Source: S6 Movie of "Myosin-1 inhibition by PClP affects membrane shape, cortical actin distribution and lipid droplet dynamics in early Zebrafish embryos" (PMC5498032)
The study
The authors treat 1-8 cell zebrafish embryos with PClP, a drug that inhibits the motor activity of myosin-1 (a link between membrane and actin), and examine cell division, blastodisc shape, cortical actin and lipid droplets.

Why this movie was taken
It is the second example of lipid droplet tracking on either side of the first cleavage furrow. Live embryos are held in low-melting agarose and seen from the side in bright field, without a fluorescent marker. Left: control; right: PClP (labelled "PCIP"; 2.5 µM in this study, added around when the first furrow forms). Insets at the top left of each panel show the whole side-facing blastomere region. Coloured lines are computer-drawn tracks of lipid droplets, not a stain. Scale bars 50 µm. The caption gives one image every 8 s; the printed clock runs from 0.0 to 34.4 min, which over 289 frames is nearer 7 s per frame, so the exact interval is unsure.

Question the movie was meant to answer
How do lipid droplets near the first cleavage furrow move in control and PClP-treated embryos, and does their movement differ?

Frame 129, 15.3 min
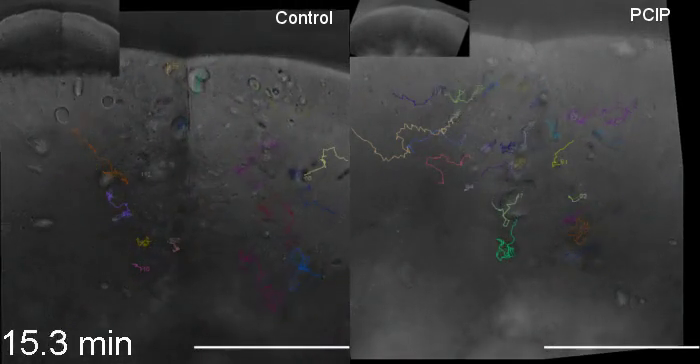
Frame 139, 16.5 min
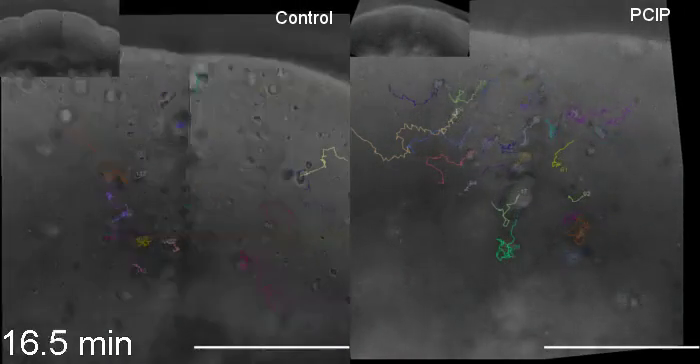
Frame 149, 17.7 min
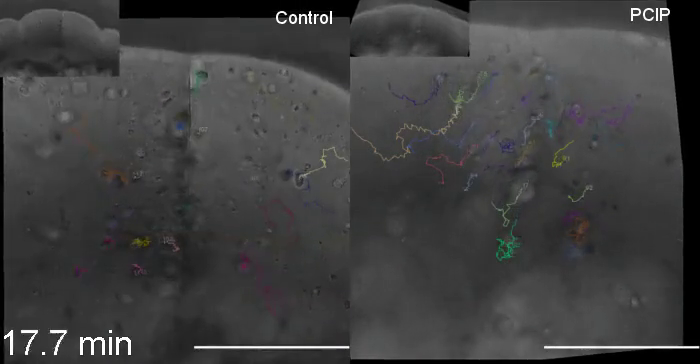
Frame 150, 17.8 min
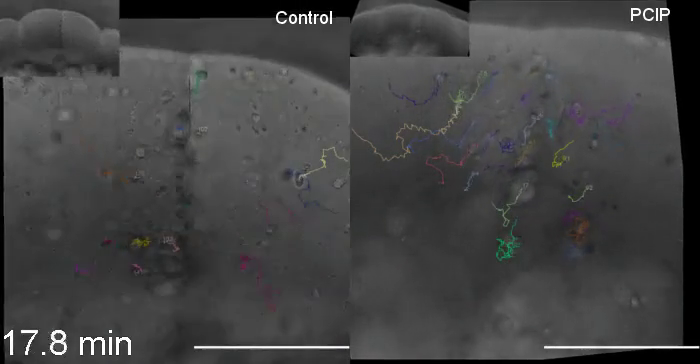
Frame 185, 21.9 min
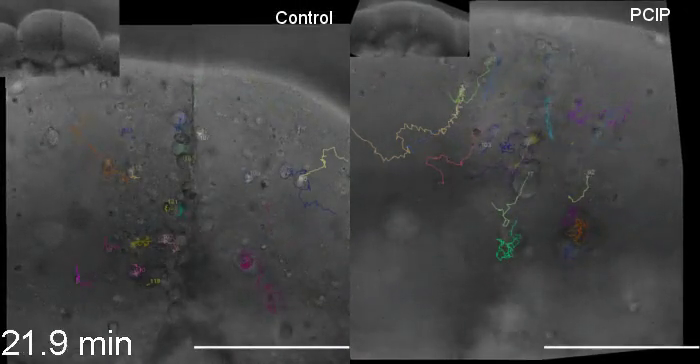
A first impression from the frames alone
Nearly synchronous flank furrows argue against a large stage difference as the reason for the open PClP cleft. Frames: shallow flank notches appear in the control at about 15.4 min, and weak flank steps appear in the PClP embryo at about 18.5 min. Known biology: early zebrafish cleavages follow one another at roughly 15 min intervals, and third-cleavage furrows flank the first plane in such a side view. Inference: if both sets of flank features belong to the same cleavage, the embryos differ by only a few minutes in cycle timing. The PClP embryo then had an open notch at 0 min when the nearly stage-matched control already had an apposed wall, so a young first furrow would be a weaker explanation. Drug effects on timing, or a different orientation of the PClP embryo, could break this argument.

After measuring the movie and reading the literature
Matching side furrows do not prove matched ages
In this movie the next pair of side furrows appears within about two printed minutes in one untreated and one drug-treated zebrafish embryo, as the paper already marks, but in the one companion drug panel whose clock could be checked the printed times conflict about 2.5-fold with another movie, so it stays undecided whether the two embryos began at the same age.

What would settle this claim, the absolute age of each embryo from raw time stamps or nuclear staging, is not in these files. So the age comparison remains untested.

Seen: third-cleavage furrows lie parallel to the first, so in side view they dent both flanks of the central pair. In the one control embryo here they appear at frames 125-131, about 15 min. In the one PClP embryo the left flank band rises from frame 127 to 151 and steps are plain by 149-157; the right flank is blacked out until frame 133. The onsets differ by 0-2 printed minutes, less than the first reader's three. The paper already marks this: S7 Fig puts third-furrow initiation at about 15 and 14 min, and Fig 2A labels the furrows. S1 and S5 show the same near-match, but share embryos, so they add little.

The inference is that the embryos are of nearly equal age, so the open PClP cleft at 0 min is not a young furrow. That needs a sound clock for each panel. In the one PClP panel that could be checked (S5), 10.4 printed minutes correspond to about 26 minutes of the same embryo in S1. Which clock is wrong is unknown.

Inferred: S6 PClP may be compressed too. Its notch is deep, shallow, deep, then flat before flank steps form, in about 16 min; the S1 PClP embryo takes about 29 min. The S6 control resembles the S1 control about 15 min into that movie, with agreeing clocks, though numerical matching failed. This would make the PClP embryo about a cycle younger at the start. I give it about 45%, because much speaks against it: S1 Text says both movies run from second to third furrow, PClP droplet speeds are not raised in S7 Fig as an uncorrected fast clock would predict, and the notch redeepening starts at a splice.

Even with matched ages the cleft would not point to the drug. Controls show an open V in three of three other movies opened, and in S5 a flank notch follows by about 10 printed minutes.

Conclusion: the furrow timing is real and already in the paper; whether it excludes a stage difference cannot be told. The leftover caution, from one panel, is that the printed times in S5 should be checked against raw records before droplet speeds are compared. The nearest other papers opened, PMC4650301 and PMC12916326, concern untreated droplet phases and furrow mechanics and do not settle it.

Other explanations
1. Embryos truly stage matched, and PClP keeps or reopens the first cleft, as the card implies. For: printed clock, S1 Text, S7 marks. Against: clock conflict in S5; open clefts in controls. About 20%.
2. Stage matched, but the open notch is ordinary variation or viewing angle. For: controls show an open V in 3 of 3 other movies: S4 at 0-15 min, S5 at 0-9 min with a flank notch by 10.7 min, S1 in its first frames. So an open notch about 10 printed min before the third furrow also occurs without drug. Against: the S6 control itself has no comparable notch. About 25%.
3. PClP flank steps are not third furrows (refocus, mask or mounting). For: mask change at frame 133. Against: the left flank rises smoothly over about 20 frames; same steps in S1 and S5. About 5%.
The remaining 5% is other causes, such as drug effects on cycle timing.

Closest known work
PMC5498032 (source, opened): nearest; same furrows and near-synchrony already marked. Left over: only the use of it as a stage argument, which is undecided, and the clock conflict between two of its movies. PMC4650301 (opened at passages): untreated zebrafish droplets alternate active and inactive states weakly coupled to cleavage; furrow initiation to maturation about 224 s; no PClP, no stage matching. PMC12916326 (opened at passages): zebrafish unilateral cytokinesis with band stability in interphase and ingression in later cycles; no PClP. PMC2686166 (abstract only, not opened): Aurora B mutant with delayed furrow initiation.

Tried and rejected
Outline tracing of the PClP inset caught the mask after frame 58 and was dropped there. Matching the S6 control to S1 failed: 0.29-0.48 with non-monotonic frames; S6 PClP was not run against another movie because no look-alike was seen. Within the S5-S1 PClP match, early frames 3, 12, 21 gave S1 frames 21, 31, 27 and late frame 166 gave 141, out of order; only frames 31-101 are used for the slope, though 121 and 141 (129 and 147) continue the trend. A combined matching run returned nothing. A search on embryo-to-embryo timing found nothing decisive.

